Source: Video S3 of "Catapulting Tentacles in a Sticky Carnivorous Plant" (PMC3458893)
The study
The authors grow the sundew Drosera glanduligera, a small annual from southern Australia, in a greenhouse. They film its trap leaves with fruit flies as prey, and study the form and mechanics of its tentacles. The paper describes each spoon-shaped, concave leaf as having numerous glue-tentacles, which carry sticky drops, towards the centre, and about 12–18 non-sticky snap-tentacles extending from the margin.

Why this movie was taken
To record the leaf after prey is on it, separately from how prey gets there. A wild-type fruit fly (Drosophila melanogaster) was put on the trap by hand. Single greyscale view of a plant growing in its pot (peat, sand and pumice gravel); no fluorescent marker or stain, so brightness is reflected light. Time-lapse, sped up 25 times; 130 frames. If played at 25 frames per second, as the paper states for other movies, frames are about 1 s apart (inferred). No clock or scale bar is visible in the frames seen.

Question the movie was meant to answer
What, if anything, do the leaf, its tentacles and the fly do after the fly is placed on the trap, and over what time?

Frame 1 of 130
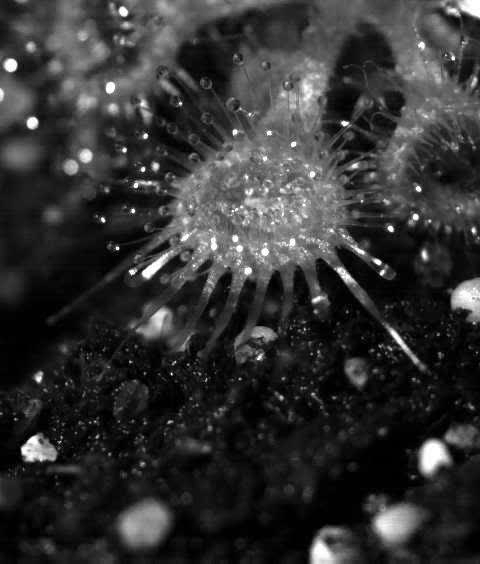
The sundew leaf is a set, open trap: a living bowl whose epidermal outgrowths divide the work of capture. Toward the blade's centre, stalked glue-tentacles secrete sticky mucilage from their gland heads, and intact drops sit on many tips around the rim and glisten across the bowl, so the glands are hydrated and secreting. From the margin nearest the soil, broad-based snap-tentacles reach outward over the ground, and the longest extend well past the glue drops; none is folded over the blade, so they appear unfired.

In sundews generally, touch to a tentacle head triggers receptor and action potentials that run down the stalk, and the stalk bends through unequal turgor change or growth between its two faces. Struggling and then chemical cues from prey can recruit further tentacles and the blade itself, which increases gland contact, hinders escape and prepares for enzyme secretion and nutrient uptake.

Placing the fly by hand bypasses the snap-tentacles' catapulting role, so the test is whether the glue-tentacles and concave blade respond to prey on their own, and how fast. I cannot make out a fly on the blade yet, and the deep bowl is still open, so this frame serves as the resting baseline.

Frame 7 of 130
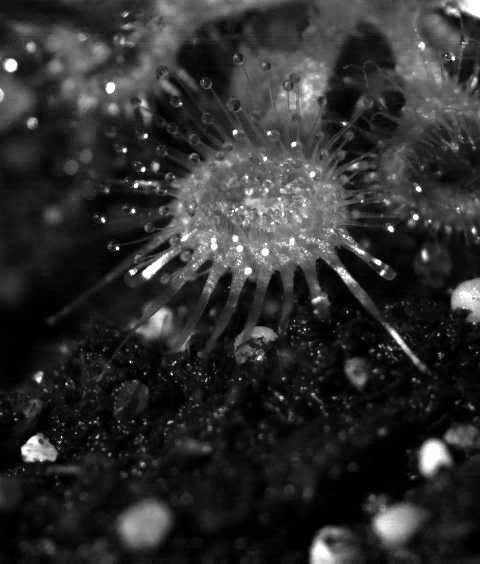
The trap stays at rest: over roughly 6 s (inferred timing), no glue-tentacle bends inward, the snap-tentacles keep their outward reach over the soil, and the blade's bowl remains as open as before. I still see no fly on the blade, so the leaf has probably had no prey stimulus yet, and this stillness doesn't count as a slow response. It does show that the stalks hold a stable posture, presumably with turgor balanced between their two faces, so later bending should stand out clearly.

The glands keep their mucilage. Some drops lose their glint in the last frame, but their round outlines persist while leaves behind the trap also darken, so the light has been partly blocked rather than the secretion lost. The shadow could come from the experimenter's hand or tool bringing the fly, though neither is visible.

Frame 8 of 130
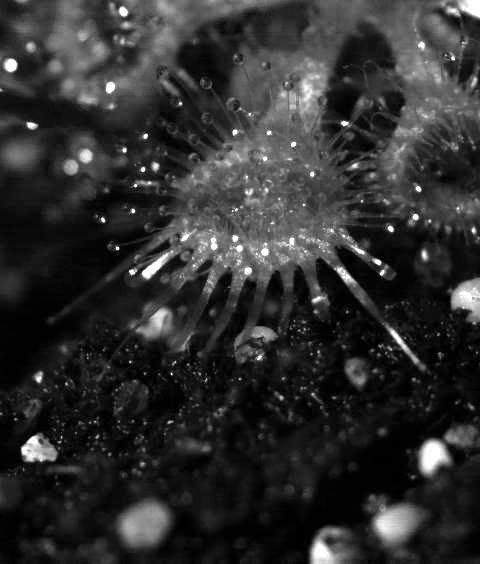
The leaf still shows no movement of its own. Over about 1 s (inferred), the snap-tentacles keep their outward reach, the blade stays open, and the glue-tentacle stalks hold their angles, so nothing yet indicates a stimulus-driven turgor change.

The mucilage is unchanged too. A short glinting thread beside one drop on the rear rim looks like a fresh pull on the secretion, but it was there when the movie began and only lost its glint while the shade lay over that side, so it is no sign that anything has touched the head. Glints inside the bowl now fade in turn while the leaves behind brighten, as a moving shadow would do, so that fading is no evidence of lost secretion either.

Something is probably being brought in between lamp and leaf, but I still cannot identify a fly, so I would not start timing a response here.

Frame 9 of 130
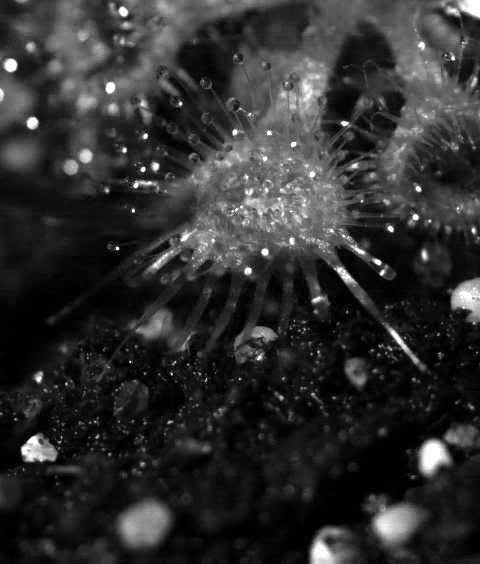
The leaf has still not visibly responded, but something has probably reached its flank. On the side away from the neighbouring trap, a smooth blur now covers the edge of the bowl, and two glue-heads that stood clear there about 1 s ago (inferred) can't be made out. Their neighbours hold their positions, so a local obstruction or contact, perhaps the tool delivering the fly, fits better than tentacle bending. I can't resolve a fly in the blur.

The snap-tentacles keep their angles and remain unfired. Glands inside the bowl now glisten while several drops on the soil-side rim lose their glints; this simultaneous swap follows the changed light, not a burst or loss of secretion. The newly lit bowl does show its floor still crowded with glands and open to prey.

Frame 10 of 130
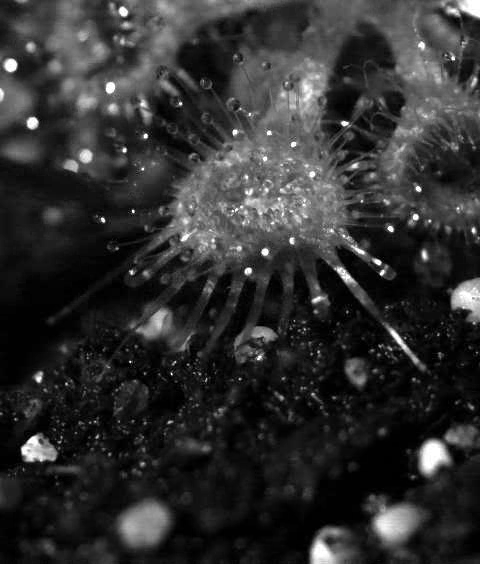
The leaf itself has still not moved; what changed is that its flank has come back into view. The blur that covered the edge of the bowl about 1 s ago (inferred) has cleared, and the margin beneath is intact, with glands along it and several glue-heads on outward-pointing stalks. A turgor-driven bend would be unlikely to appear and reverse this quickly, so this strengthens the reading of something passing in front of the leaf. It has only moved on: a soft blur now lies farther out and toward the rear, hiding glue drops there and the bright streak beyond the flank that has been in view since the start. This is probably the tool or hand bringing the fly.

The nearby snap-tentacles hold their outward reach even though something came so close, so either their heads were not touched or any contact was too weak to fire them. No fly is visible on the exposed flank, so I would not yet start the response clock.

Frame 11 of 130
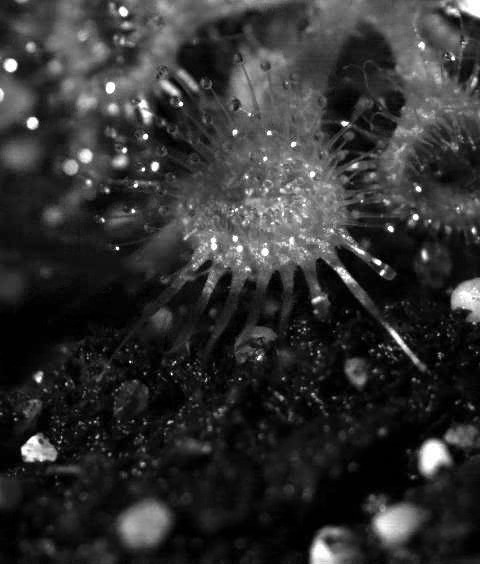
The leaf shows no clear response, but the delivery has probably returned to its flank. On the side away from the neighbouring trap, a smooth grey blur hides the long snap-tentacle and the shorter ones beside it, and the bowl's rear flank has dimmed. Snap-tentacles of this species can bend fully within about 75 ms (PMC9740574), so they could have sprung within this roughly 1 s step (inferred). However, no stalk lies folded across the lit part of the bowl, so concealment by a tool, a hand or the fly held out of focus is likelier; their position when uncovered will settle it.

The snap-tentacles along the soil-side margin keep their outward reach. Glands above their bases now glisten where they were dark before, showing that this rim still carries secretion and supporting the earlier view that its lost glints were an effect of lighting. I still can't identify a fly, so the response clock has no secure start.

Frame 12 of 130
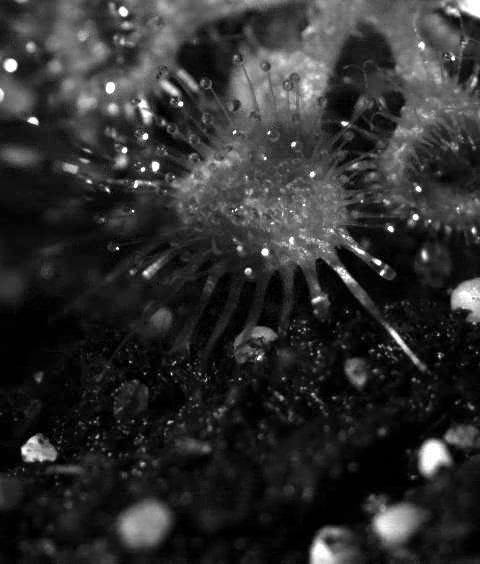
The leaf still shows no response, and the flank hidden about 1 s ago (inferred) settles the open question. Its snap-tentacles have reappeared pointing outward, one with a brightly lit end, and none lies across the blade, so they did not fire behind the blur. Something passing in front of the leaf remains the best explanation.

Glints have now faded along the soil-side margin nearest that flank, while the rear flank and its glue drops have become clear. The snap-tentacle stalks below the darkened margin keep their lines, so this is probably a moving shadow rather than lost mucilage or bending. A small hooked shape within the shade could be a stalk or part of a fly, but I can't tell which, so the response clock still has no start.

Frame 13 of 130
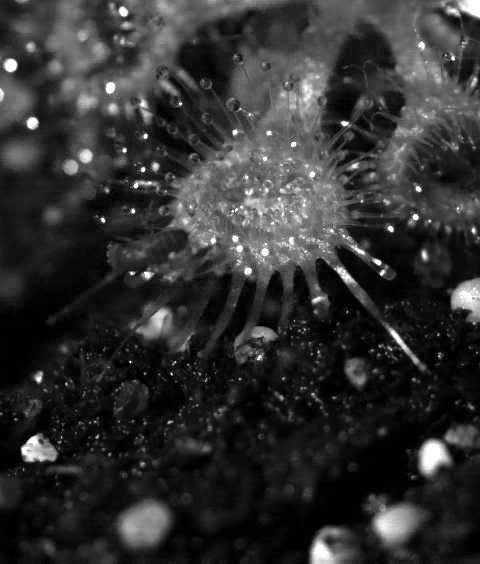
The trap probably now has its prey. On the flank away from the neighbouring trap, where only outward-pointing tentacles were visible about 1 s ago (inferred), there is an elongated body with dark cross-bands like a fruit fly's abdomen at the end nearest the blade. Thin strokes beside it, absent from the empty flank, are probably legs in the air; I can't clearly make out head or wings. It lies across the margin and the snap-tentacle stalks there, not deep in the bowl, so it may be touching only a few outer glands. I can't tell whether mucilage already holds it, so this is a provisional start for the response clock.

The leaf shows no response yet. The bowl stays open, the soil-side snap-tentacles keep their lines, and a long one still appears to point outward past the body, so the fly's weight on the stalks has not fired them. The returning glints across the blade reflect restored light, not new secretion.

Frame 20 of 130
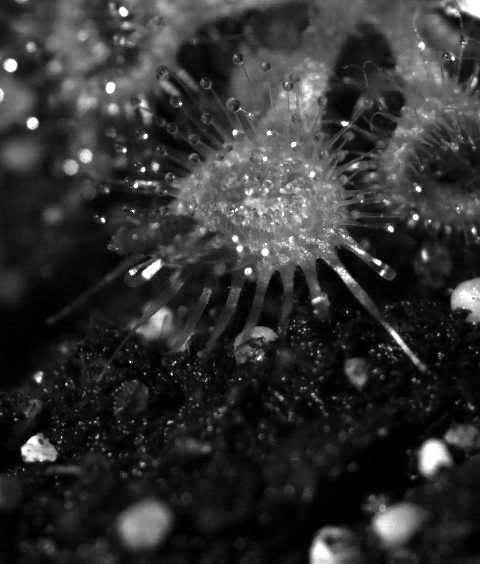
The leaf has probably begun to respond, and only where the prey lies. For about 4 s (inferred) after the fly appeared, its body stayed put. Over the last 3 s its banded abdomen has moved about a tenth of the blade's width, mostly toward the rear flank, with the biggest step last. The small glue-heads beside it shift too, and an inner marginal gland has disappeared from view.

Smooth one-way movement of several neighbouring parts suggests glue-tentacles under the fly bending and lifting it. Probably touch set off action potentials that changed turgor or extension between the stalks' two faces. The fly is probably alive and supplying that stimulation: thin leg-like strokes beside its body sit in a different place from one second to the next, even while the body is still. Their kicking could also add to the movement.

The rest of the trap is quiet: glands across the bowl and on the rear rim hold position, and the long snap-tentacles still point outward. A bright snap-tentacle face beside the fly and the stalks below it are relit as the body lifts clear, not fired. So any recruitment is local so far.

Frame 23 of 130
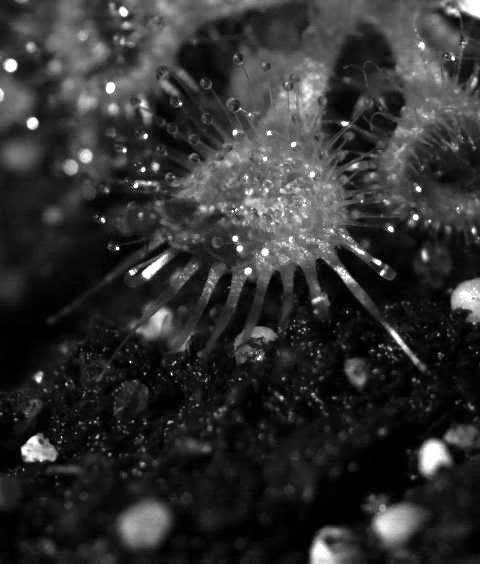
The glue-tentacles are probably lifting the fly off the margin and toward the bowl. Over about 3 s (inferred) its dark body moves mainly toward the rear flank and only a little inward, at about 4% of the blade's width per second and fastest in the first second or two. As it leaves, the bases of the soil-side snap-tentacles come into view, as does an outlying glue drop on a thin stalk. Small gland heads beside the fly shift and become clearer along its inner edge.

One-directional travel without a rebound fits several adhesive stalks bending together, probably through a rapid turgor or extension difference between their faces. The fly's own pushing could still add to it, because I can't separate the stalks beneath it from its legs.

The uncovered snap-tentacles still point outward, their lit faces simply showing closer to the base as the fly clears them, and distant glands hold position. So recruitment remains local.

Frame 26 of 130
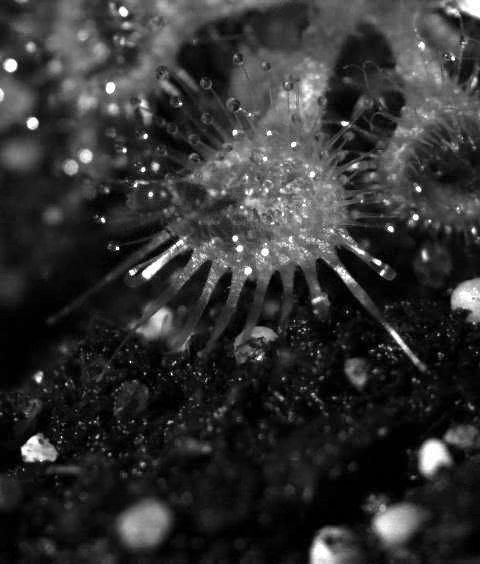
The glue-tentacles on the fly's flank are probably still lifting it across the margin and into the bowl, about 13 s after it first appeared (inferred). Its dark body travels inward and toward the rear flank without rebounding, and the last step is at least as large as those before, so the slowing I noted was not the end of the movement. As it leaves, the soil-side margin and the snap-tentacle bases come into clear view, while glands on the bowl floor nearest the fly become covered or shaded.

A glue drop on the fly's outer side shifts steadily in the same direction. This supports stalks bending behind the prey, probably by a rapid difference in turgor or extension between their faces, though a tethered head could instead be dragged by a pushing fly. A rear-flank drop also vanishes, either displaced or hidden.

The visible snap-tentacles still point outward and distant glands hold position, so the response remains local, with no clear folding of the blade.

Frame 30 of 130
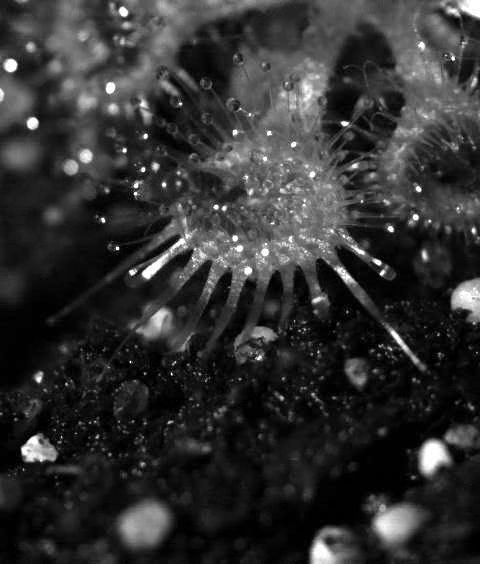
The glue-tentacles keep drawing the fly inward, about 17 s after it first appeared (inferred). Its body advances by roughly a tenth of the blade's width over 4 s, inward and toward the rear flank, while the rest of the trap holds still. Its steps grow a little within this interval, yet the pace stays below that of the first seconds of lifting, so this is uneven carrying, not a sustained acceleration. Stalks bending at different times, or more heads attaching and sharing the load, could give that rhythm, and so could pushing by the fly.

Behind the fly, the soil-side flank opens to view, and there the bending itself begins to show: a pale stalk now leans up from the uncovered margin toward the prey, with small heads near its tip. Short gland stalks stand out on the bowl floor beside it, with two heads glinting in the last frame; they may only be relit as the fly's shadow moves off them.

The base of the long snap-tentacle is also uncovered, still aimed outward. The blade shows no clear folding.

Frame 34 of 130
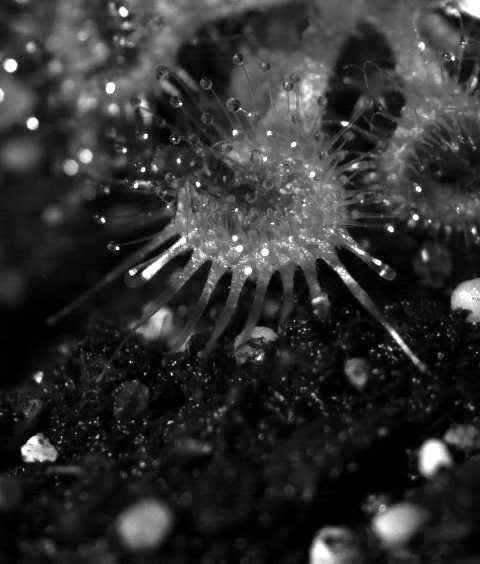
The glue-tentacles are probably still drawing the fly into the bowl, about 21 s after it appeared (inferred), and they now swing it as well as carry it. The fly's outer end travels about twice as far as its banded abdomen, so the body pivots while it moves inward and toward the rear flank. The pace is jerky: a quick first second, a slower one, about 1 s of near pause, then another advance. Stalks bending at different times could do this, as could viscoelastic mucilage giving way or the fly struggling; a thin, curved, leg-like line now shows against the rear flank.

On the flank it has left, the pale structure rising from the margin broadens into several stalks side by side, leaning the way the fly went, while thinner ones beside them carry drops. This supports active bending there. The bowl's centre darkens as prey or its shadow reaches deeper, and drops on the rear flank near the fly shift or vanish behind it.

The two gland glints on the bowl floor vanished within a second, so they were probably passing reflections. Soil-side drops and visible snap-tentacles hold position, keeping the response local; blade folding isn't evident.

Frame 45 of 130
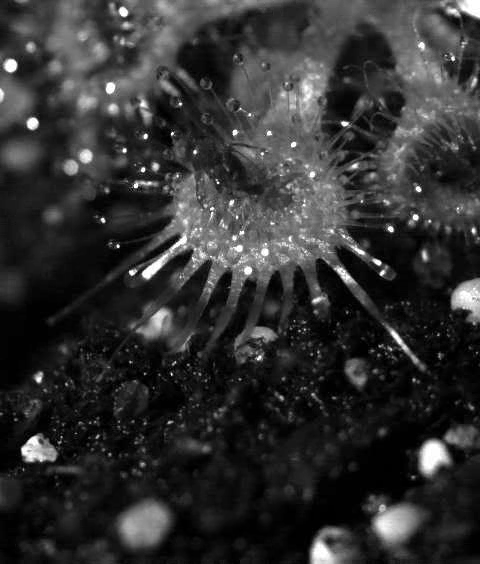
Recruitment has probably spread from the glue-tentacles holding the fly to their neighbours, about 32 s after it appeared (inferred). On the flank the fly has left, thin stalks curve inward over the margin step by step, and the outlying drops there disappear from their old places, exposing smooth blade surface beneath. In the last few seconds a long-stalked drop farther out, well clear of the fly, starts to edge the same way. This sustained one-way sweep supports active bending, probably as action potentials trigger unequal turgor or extension across each stalk, though heads nearer the fly may be dragged by mucilage.

Carrying has meanwhile slowed to a creep, about 1% of the blade's width per second against some 4% at the start. A fine, bent, leg-like line beside the fly changes shape over several seconds, then opens into a fan toward the rear flank, suggesting struggling that could stimulate more glands.

On the soil-side bowl floor, glints multiply and persist for several seconds, so tilting glands are now likely there, although shifting shade could contribute. The soil-side snap-tentacles stay outward, and blade folding remains unproven.

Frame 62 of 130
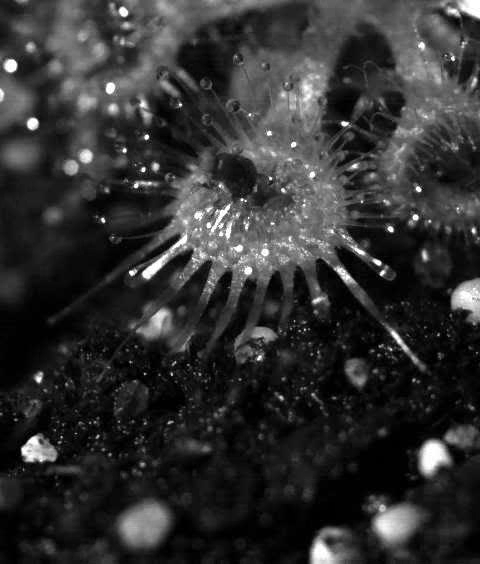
Recruitment has probably reached the rear flank, so glue-tentacles now close on the fly from more than one side, about 49 s after it appeared (inferred). A rear-flank drop stays almost still until about halfway through this interval, then moves inward at a growing pace and ends beside the fly. Its separation from the body favours active bending over dragging, though a hidden mucilage link is possible. An outlying drop on the fly's entry flank also shifts slowly in one direction.

The fly continues inward abdomen first: a grey rounded end, probably its head, comes into view on its outer side. A bent, leg-like line keeps reaching from it toward the rear-flank glands, then in the last second vanishes as the body suddenly rounds up. No stalk moves that abruptly, so the fly probably did this itself and is still struggling. Below it, the glints lengthen into persistent, parallel streaks aimed roughly toward the fly. This strengthens the case for leaning stalks, presumably recruited by conducted signals, although the retreating shadow also improves their lighting.

The soil-side snap-tentacles still reach outward and the blade outline is stable, so the tentacles, not blade folding, account for the visible response.

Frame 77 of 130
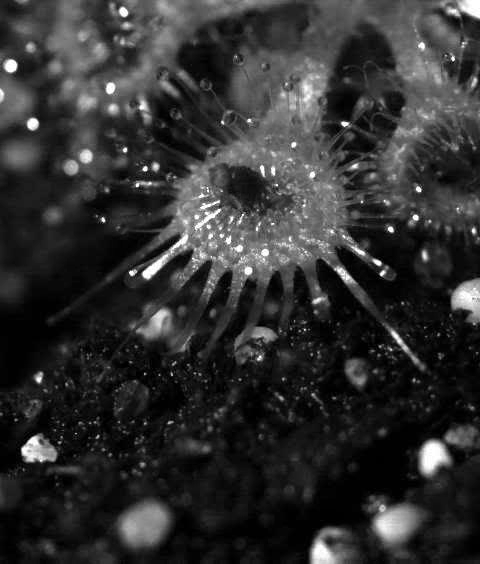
The glue-tentacles now probably hold the fly from several sides and are drawing it down into the bowl, about 64 s after it appeared (inferred). Its body creeps inward and downward with the grey, head-like end following. On top of this one-way travel the fly makes quick, reversible movements: it stays rounded for a few seconds, stretches out again with its leg-like line, rounds up for about 1 s and stretches once more. Reversal within a second or two is not how the stalks behave here, so the fly is probably alive, held, and still stimulating the glands.

Recruitment widens. Several drops beyond the rear rim move steadily toward the blade, well clear of the prey, which argues for active bending after a conducted signal over dragging by mucilage. Beside the fly, two lit stalks newly stand out on the rear flank, while streaks on the entry flank spread into a fan converging on its new position. Changing reflection angles exaggerate the streaks' jumps, but the drop movements support real leaning.

The soil-side snap-tentacles remain outward, and the blade still shows no clear folding.

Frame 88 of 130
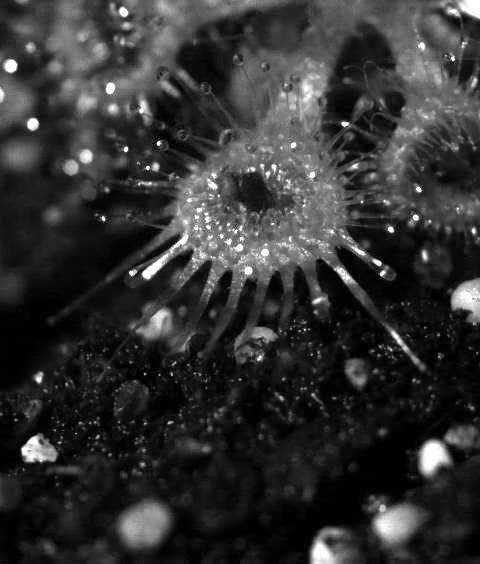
The leaf is still lowering its prey toward the centre of the concave blade, about 75 s after the fly appeared (inferred). The fly's dark body moves slowly inward and downward without rebounding, its upper edge drops and less of it shows, while its grey rounded end follows, so it is probably sinking among the glands. Struggling can't be excluded, but I can't resolve leg movements.

Outlying glue-tentacles respond more clearly. Their drops beyond the rear rim travel steadily toward the blade, faster in the second half, and one already at the rim passes over it and is lost beside the fly's head end, probably the first of them to reach the prey. The others are still clear of the fly, which supports conducted signals and active bending, probably through unequal turgor or extension across each stalk. Their convergence should eventually press more glands onto the prey.

Beside the fly, the long bright streaks break into short glints within about 2 s while new glints appear on the rear flank. Stalks may be tilting, but such a quick switch makes streak length a poor measure of bending. The snap-tentacles and blade outline hold still.

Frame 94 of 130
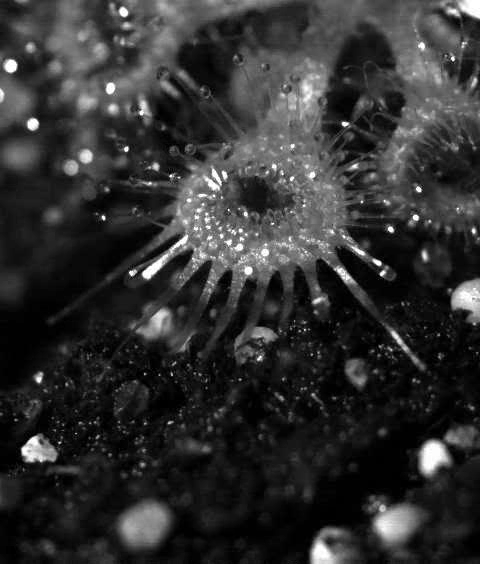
The outlying glue-tentacles keep closing on the blade about 81 s after the fly appeared (inferred), even though their heads remain clear of the prey. Beyond the rear rim, two drops sweep toward the leaf in small, steady steps, and a third sinks toward the rim and becomes harder to see. A drop on the entry flank also edges bladeward. This sustained travel without visible contact again favours active bending, probably a conducted signal changing turgor or extension across each stalk.

The fly sinks a little farther among the glands. Its dark upper edge lowers and its visible part flattens, while its grey rounded end persists but dims. Beside it, streaks on the rear flank lengthen over about 4 s into a fan pointing toward the prey. Their gradual growth fits tilting stalks, though reflection angle still limits that reading.

The visible snap-tentacles and the blade outline hold still, so tentacle bending remains the visible response.

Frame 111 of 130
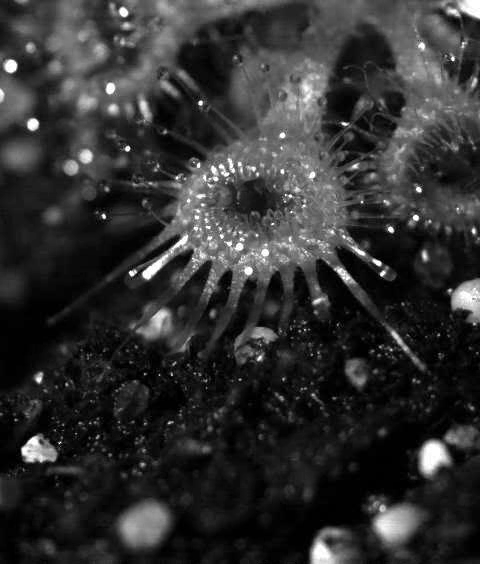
The trap has shifted from carrying the fly to closing around it, about 98 s after it appeared (inferred). The fly now stays near the blade's centre, and its dark form shortens on the side toward the neighbouring trap, where gland heads glint at its edge. Distinct heads also ring its soil-side edge, probably bringing more glands against the prey before digestion, though contact isn't resolved. Its grey rounded end is clear again, so the slight dimming of the last interval did not mean that this end had gone under.

The outlying glue-tentacles now arrive. One rear-rim drop crosses the margin within about 10 s and joins a row of glinting stalks on the rear flank. Two drops behind it follow; one slows as it nears the rim, while farther drops keep descending. On the entry flank, the long-stalked drop that was recruited early slows as well, having swung in by about a third of the blade's width. This staggered travel fits conducted signals driving unequal turgor or extension, reaching the rear tentacles later than those on the entry flank.

The snap-tentacles and blade outline still hold.

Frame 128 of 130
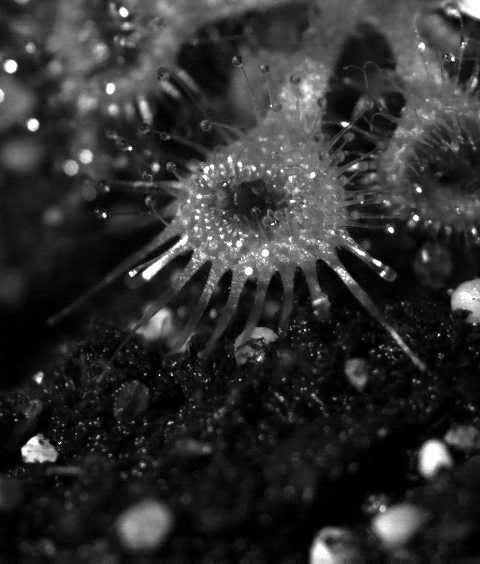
The leaf keeps closing over prey it has stopped carrying, about 115 s after the fly appeared (inferred). The fly stays near the blade's centre, while gland heads on its soil-side edge lean inward on lengthening, more visible stalks until a few overlie its dark outline. This probably brings more secretory surface to the prey and makes escape harder, though contact and digestion can't be seen.

Outlying glue-tentacles are still arriving. One drop on the rear-flank margin moves over the rim into the row of glinting heads, another approaches behind it, and a more distant one descends steadily on a visibly curving stalk, slightly faster later on. That uninterrupted movement without touching the fly again favours conducted signals and active turgor- or extension-driven bending.

The snap-tentacles still point outward and the blade outline is stable. So with prey placed by hand, glue-tentacles account for the visible capture within about two minutes, without snap firing or clear blade folding; the outer ones have not finished.

